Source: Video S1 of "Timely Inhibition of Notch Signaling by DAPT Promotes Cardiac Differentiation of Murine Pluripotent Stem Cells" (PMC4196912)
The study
The authors reprogram mouse embryonic fibroblasts into induced pluripotent stem cells (iPSCs), grow them as embryoid bodies, and test how ascorbic acid (AA) and the Notch pathway inhibitor DAPT, given at different stages, affect differentiation towards heart muscle cells.

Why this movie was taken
It shows live cells from the group given AA without DAPT (G3), for comparison with a group given AA followed by AA plus DAPT (G4, filmed separately). In the general protocol, embryoid bodies form in hanging drops for 2 days, are kept in suspension for 2 more, and attach to gelatin-coated plates on day 5; AA is used at 100 µM. The movie is a single greyscale panel that appears to be transmitted light, with no fluorescent marker visible. The iPSCs carry GFP under the Oct4 promoter, but this does not appear to be shown here. The day of filming, frame interval and scale are not given for the movie, and no clock or scale bar is visible in the frames supplied.

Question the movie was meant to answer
Does any part of this AA-treated culture move during the recording, and if so where, how, and with what timing?

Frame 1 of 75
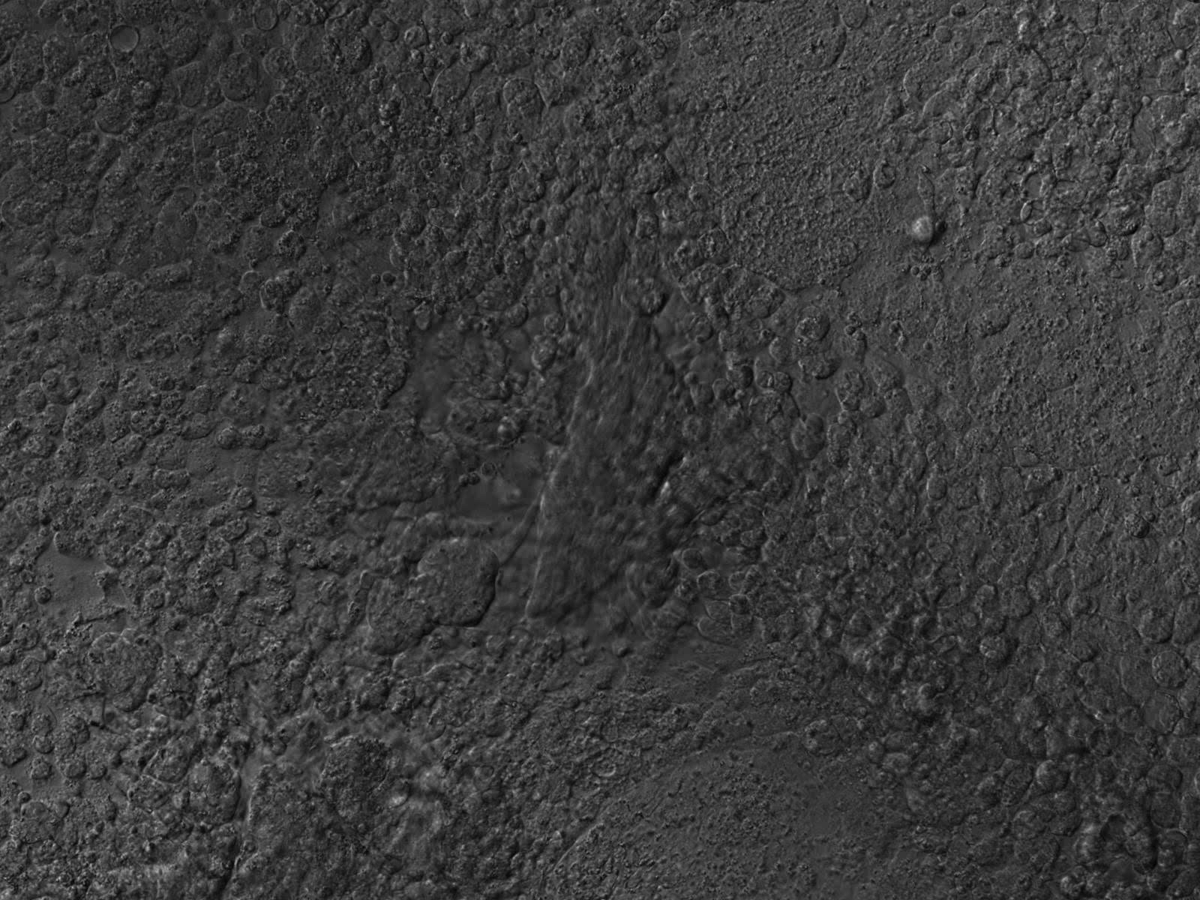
This culture is probably the spread outgrowth of attached embryoid bodies, in which pluripotent cells have differentiated into a mixture of types, some possibly heart muscle. In other work, ascorbic acid favours cardiac differentiation, partly by supporting collagen synthesis and so the matrix on which cardiac progenitors expand. DAPT blocks γ-secretase and hence Notch cleavage, but these cells did not receive it. Immature cardiomyocytes typically beat without nerves: spontaneous depolarisation opens calcium channels, calcium release from the sarcoplasmic reticulum shortens the sarcomeres, and gap junctions spread the excitation so that neighbours contract together. The movie tests for that behaviour, since rhythmic, local shortening would be functional evidence of heart muscle.

At this moment the tissue is visibly heterogeneous. Rounded, granular cells pack most of the field, flatter and finely textured sheets lie between them, and a compact wedge of tissue runs through the centre, with lengthwise streaks in its narrower part and a sharp edge along one flank. Its cells or matrix seem aligned, and thin strands tie it to the neighbouring cell cluster, so it could transmit tension. That makes it a candidate contractile bundle, but fibroblasts or smooth muscle could align similarly. One unlabelled frame shows neither sarcomeres nor beating, so identity and activity remain open.

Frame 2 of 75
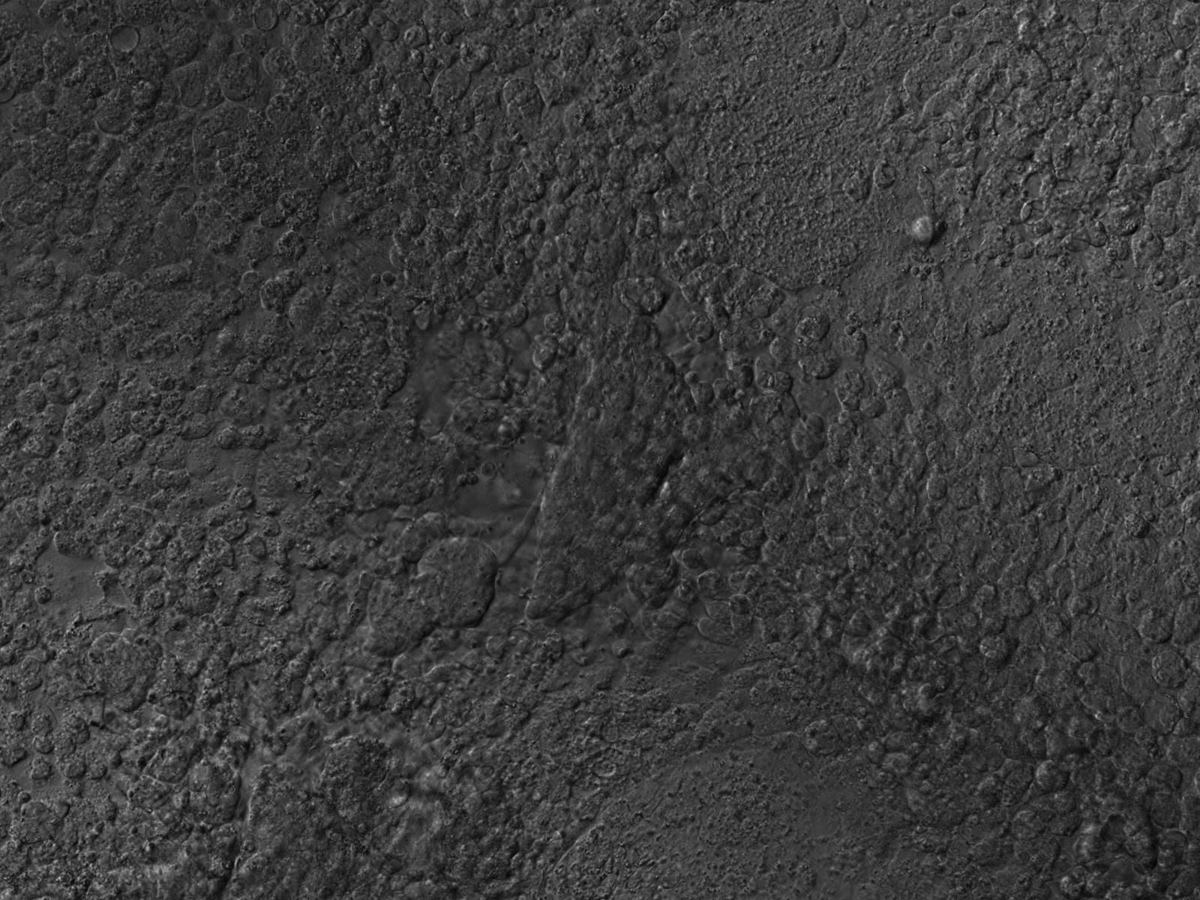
The central wedge is relaxing. Its narrow neck and its lower body move apart along its length by about three pixels, roughly 1% of the distance between them, as granules, rounded cells and cell borders come into view where the neck was streaked. Far cells look equally sharp in both frames and do not shift, so neither the stage nor overall focus explains this. The streaks were therefore probably motion smear, and not evidence of aligned cells or matrix.

Lengthening of this kind fits the end of a beat in coupled cardiomyocytes, when calcium is pumped back into the sarcoplasmic reticulum and elastic attachments pull the tissue out again. It is too abrupt for migration or growth.

The wedge is not alone. The rounded cluster beside it and the flatter cells around that cluster also shift back by a pixel or two, so they may be relaxing too, or may be dragged by the wedge. One change does not establish rhythm, so beating still needs a repeat.

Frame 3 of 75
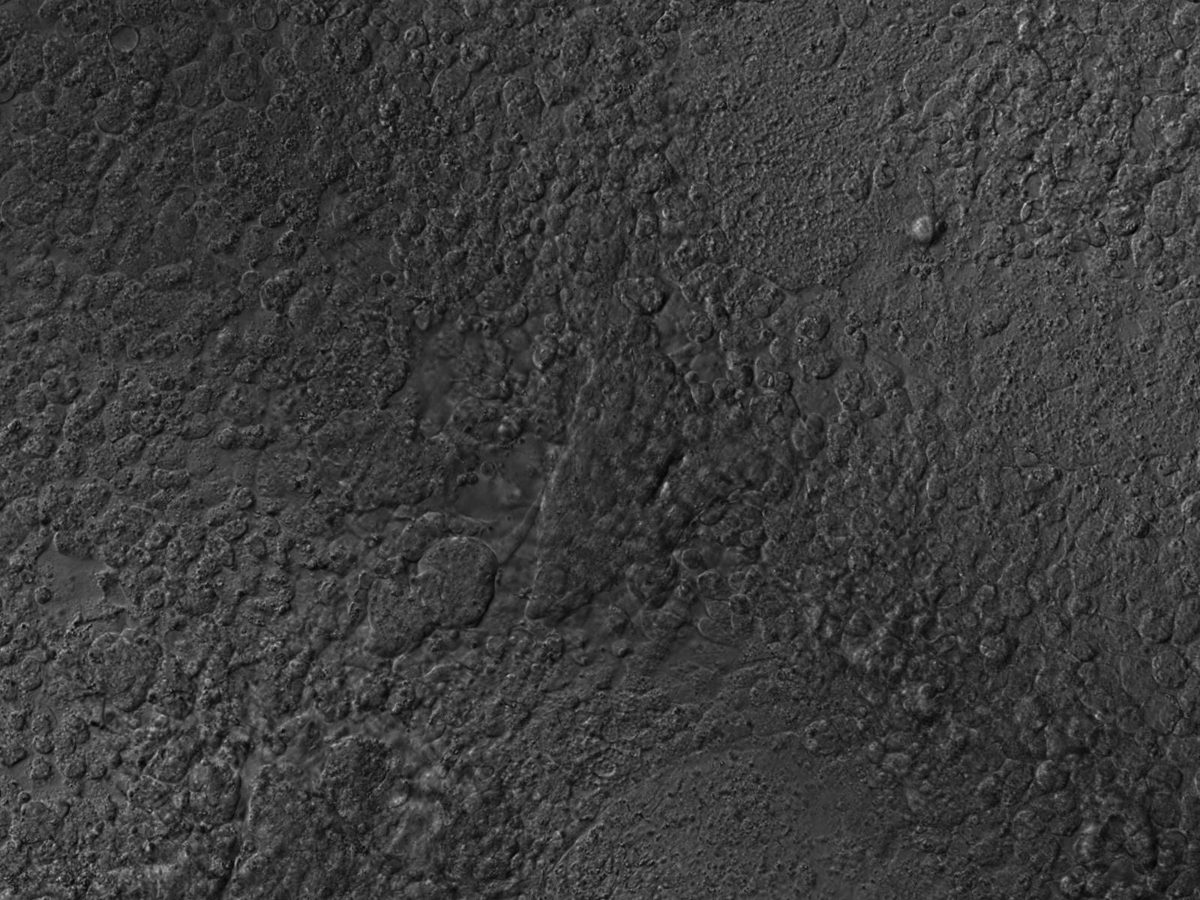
The wedge has stayed still over this interval. Its granules and cell borders are as sharp as in the previous frame, and its neck, lower body and tip have not shifted measurably. The rounded cluster beside it has not quite finished, however: its upper rim moves back by about one pixel more before settling, while the tissue further away is still.

The wedge's earlier movement was therefore brief and ended in a pause at its longer length, which argues against steady migration or slow spreading. If these are cardiomyocytes, the pause probably corresponds to the relaxed phase between beats, when calcium has been cleared and pacemaker currents are slowly bringing the membrane back towards threshold.

The cluster's later recovery is a hint that it is not simply carried along by the wedge, since it moves while the wedge does not. It could be contracting tissue in its own right, or a softer structure that springs back slowly. A second movement in either place would favour beating.

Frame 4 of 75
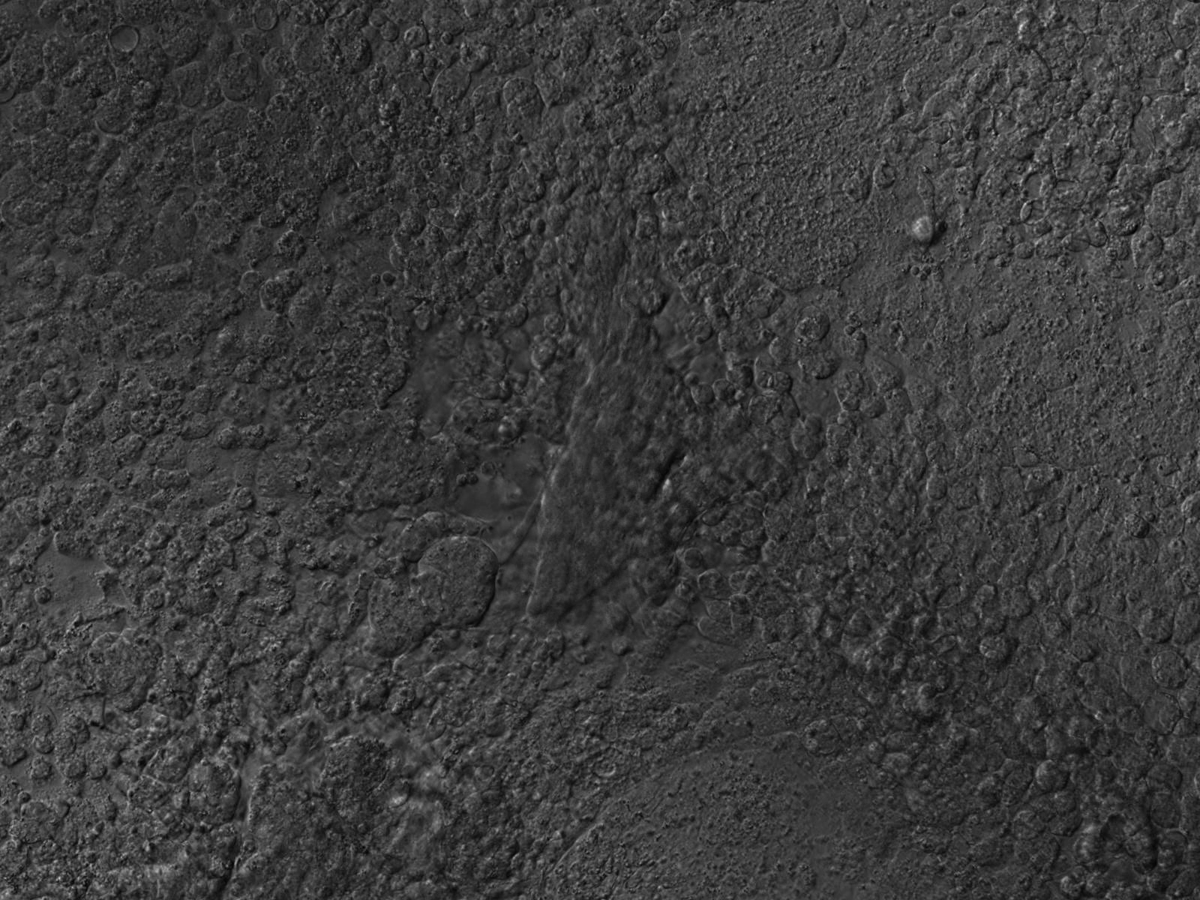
The wedge has contracted. Its lower body and its neck move towards each other along its length, by nearly 3% of the distance between them, so this is shortening and not a sideways tug. Motion blurs granules across the body and streaks the neck, while distant cells remain sharp and still.

The two ends do not shorten equally. The body, with the cells along its far flank, has already moved by most of a beat's excursion, but the neck has covered only part of its own. Excitation has therefore probably reached the body side first, releasing calcium and shortening sarcomeres there before the neck.

The lower tip is not a fixed anchor: it is drawn up by about two and a half pixels, and tissue just beyond it follows more weakly. The rounded cluster beside the wedge hardly moves during this contraction, so the strand between them carries little of the pull.

A shortening that repeats an earlier relaxation in the same tissue makes beating more likely than a single tug. Rhythm, and muscle type, remain open.

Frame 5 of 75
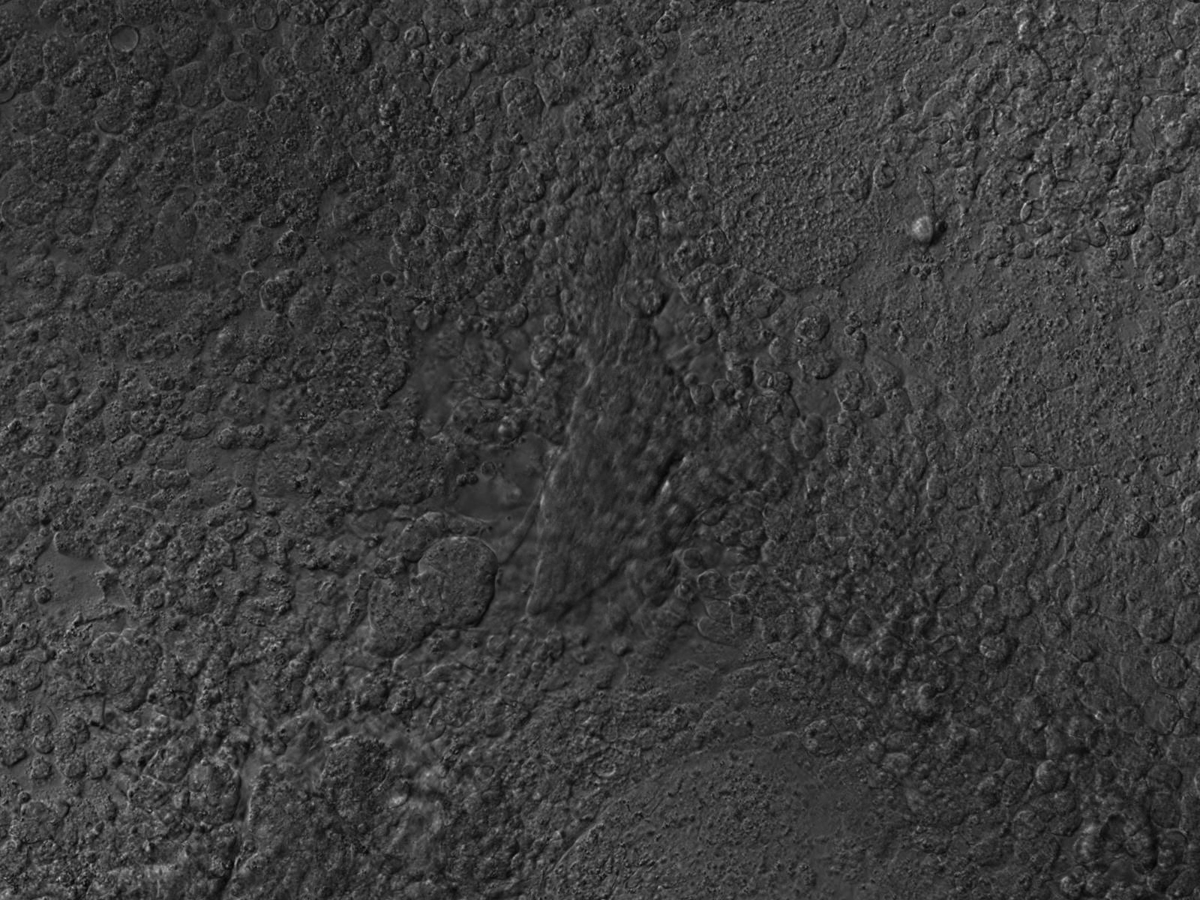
The same contraction continues, but its centre of action has moved along the wedge. The upper body, which moved first, has already gone back to its resting place and the lower body is starting to lengthen, while the neck is pulled in further than in the previous frame. Total shortening is almost unchanged because one end relaxes as the other contracts.

This order fits one wave of excitation that begins on the body side and reaches the neck a fraction of a frame later, with calcium reuptake following in the same order. The neck could instead lag because it is stiffer or is stretched passively by the body, which movement alone cannot exclude. A second beat caught at a similar phase is unlikely, since that would show the body contracted again.

The wedge's tip is still drawn in, and its neck and body remain blurred because they are displaced and moving. The active region has not spread to the rounded cluster or to distant cells. Rhythm still needs another rest and further contractions.

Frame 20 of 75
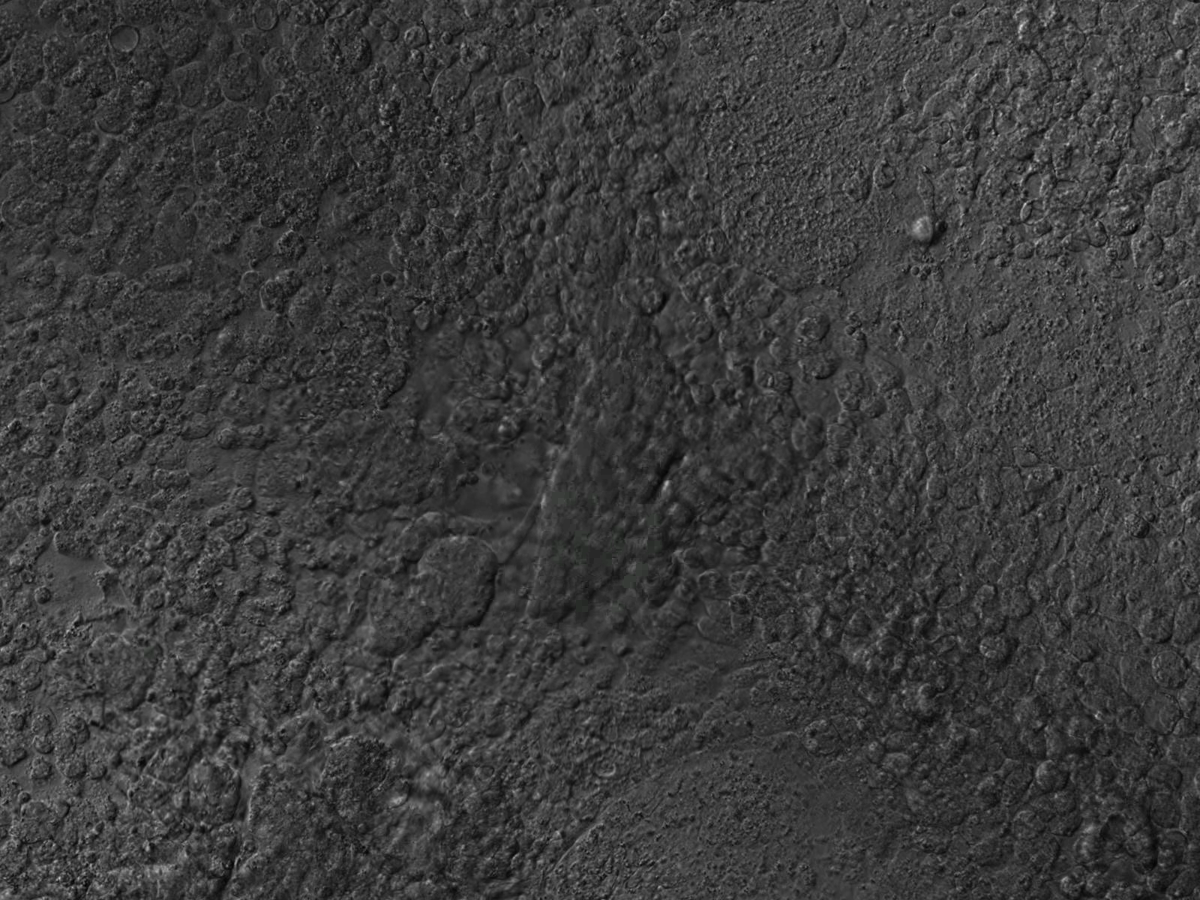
The wedge has beaten twice more and then paused, and in this frame it is just starting to contract again. It shortens around frames 9 and 13, a little over four frames apart, then lies relaxed from frame 15 to frame 19. By frame 20 it is about a third shortened, with the body again ahead of the neck. Repeated shortening and full recovery in place make spontaneous beating the best explanation; the missed beat suggests that a pacemaker paused or that its signal failed to reach the wedge.

The neighbouring rounded cluster, with the flatter cells around it, keeps a rhythm of its own. These cells draw together around frames 7, 11–12 and 17, so they contract even while the wedge rests. That rules out passive drag for them and shows that the wedge's pause is real.

A third patch, a granular mound further out on the far side of the cluster, twitches more weakly at frames 8–9 and 19–20. The culture therefore probably holds several poorly coupled groups of muscle cells, each with its own pacemaker. Smooth muscle remains possible.

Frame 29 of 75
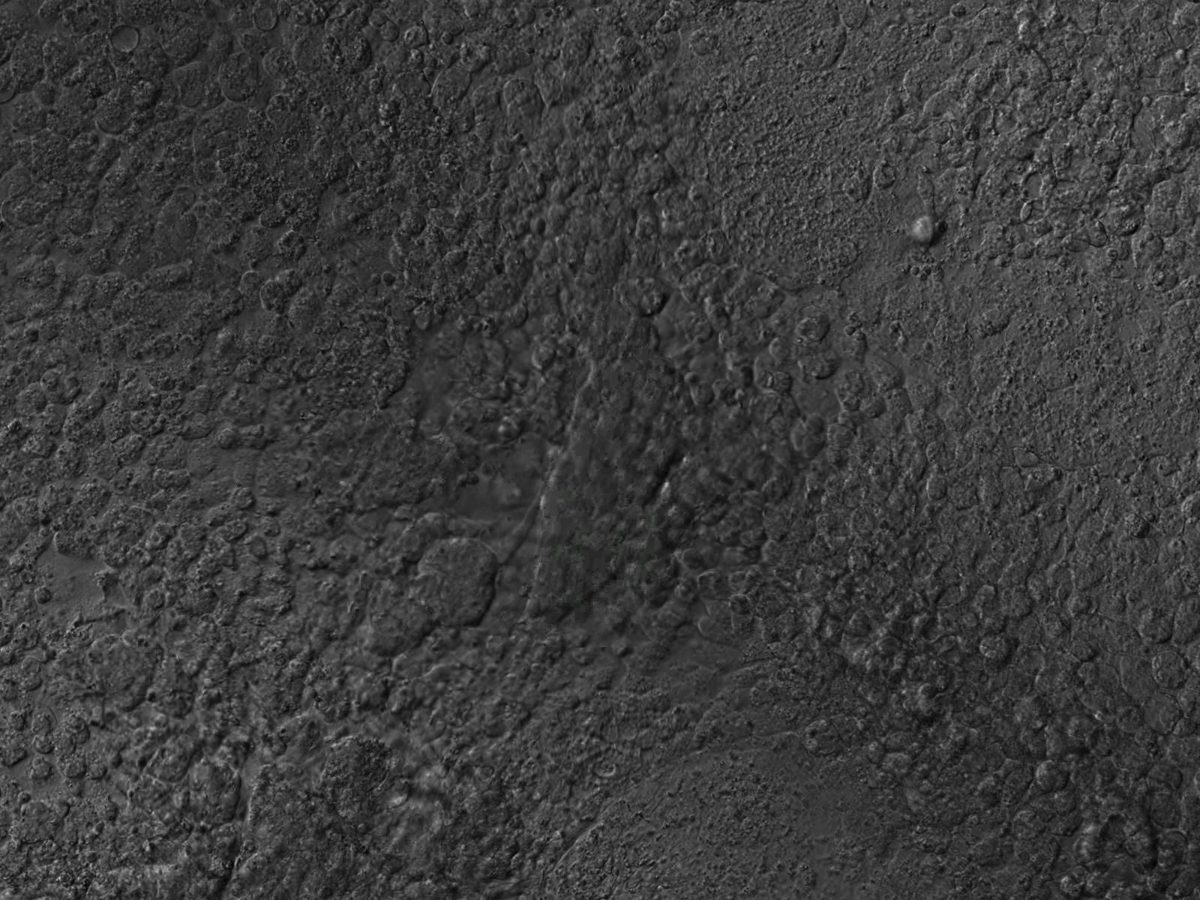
The wedge has completed one beat, paused again, and is now relaxing from the next. It was fully shortened at frame 21, lay still from frame 23 to about frame 27, contracted again at frame 28 and is still partly shortened here, with the neck recovering later than the body. The gap between these beats is again about seven and a half frames, close to twice the earlier spacing, as if every second beat were dropped. A pacemaker that fires irregularly would look similar.

Each contraction reaches the same size, about 4% of the distance between neck and lower body, so the pauses do not come with weakening. The shifts are smaller than a cell, probably because the cells pull against stiff attachments.

Tissue outside the wedge is not all still. The rounded cluster and its surrounding flat cells contract near frames 22–23 and 28–29, and the more distant granular mound contracts in this frame. The first of those cluster beats falls while the wedge is resting, so the groups are not driven by one trigger. Many other cells show no movement and may be non-muscle.

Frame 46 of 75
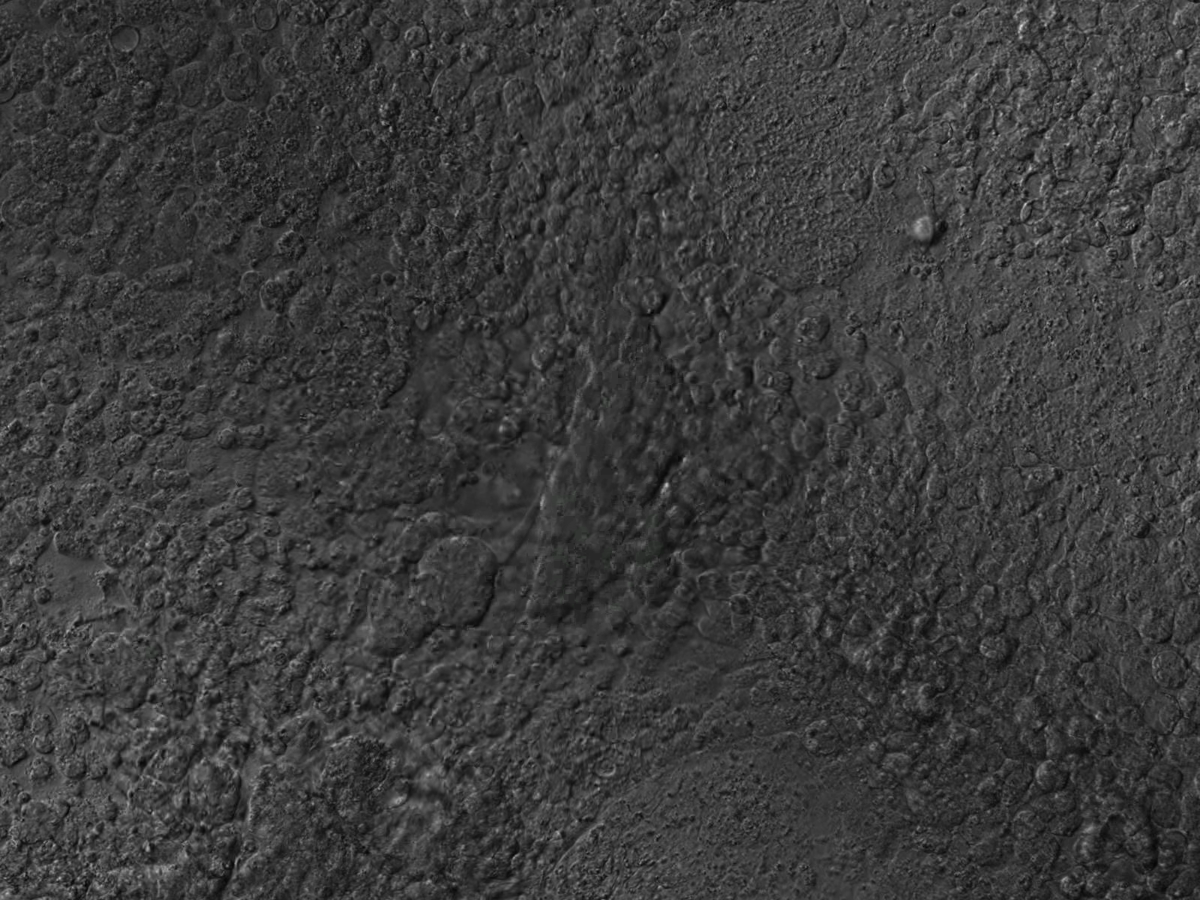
The wedge now beats without missing, and in this frame it is relaxing from its latest contraction. It shortens around frames 32–33, 36–37, 40–41 and 45, four to four and a half frames apart, and returns fully to rest each time. The longer gaps of the previous stretch have gone, so whatever interrupted the trigger or its spread has cleared without any visible change in the tissue.

Each beat again shortens the wedge by about 4% or slightly less when the frame misses the peak, and the body again leads the neck by a fraction of a frame. In cardiomyocytes, full recovery would mean calcium being cleared from the cytosol, myosin detaching and elastic attachments pulling the wedge back.

The rounded cluster and its flat neighbours contract near frames 33, 38 and 44, about five frames apart, and the distant mound near frame 39. The cluster's beat drifts in and out of step with the wedge's, so it probably has a separate pacemaker. With one to two frames per contraction I cannot compare the speeds of shortening and relaxation, and without a time scale smooth muscle cannot be ruled out.

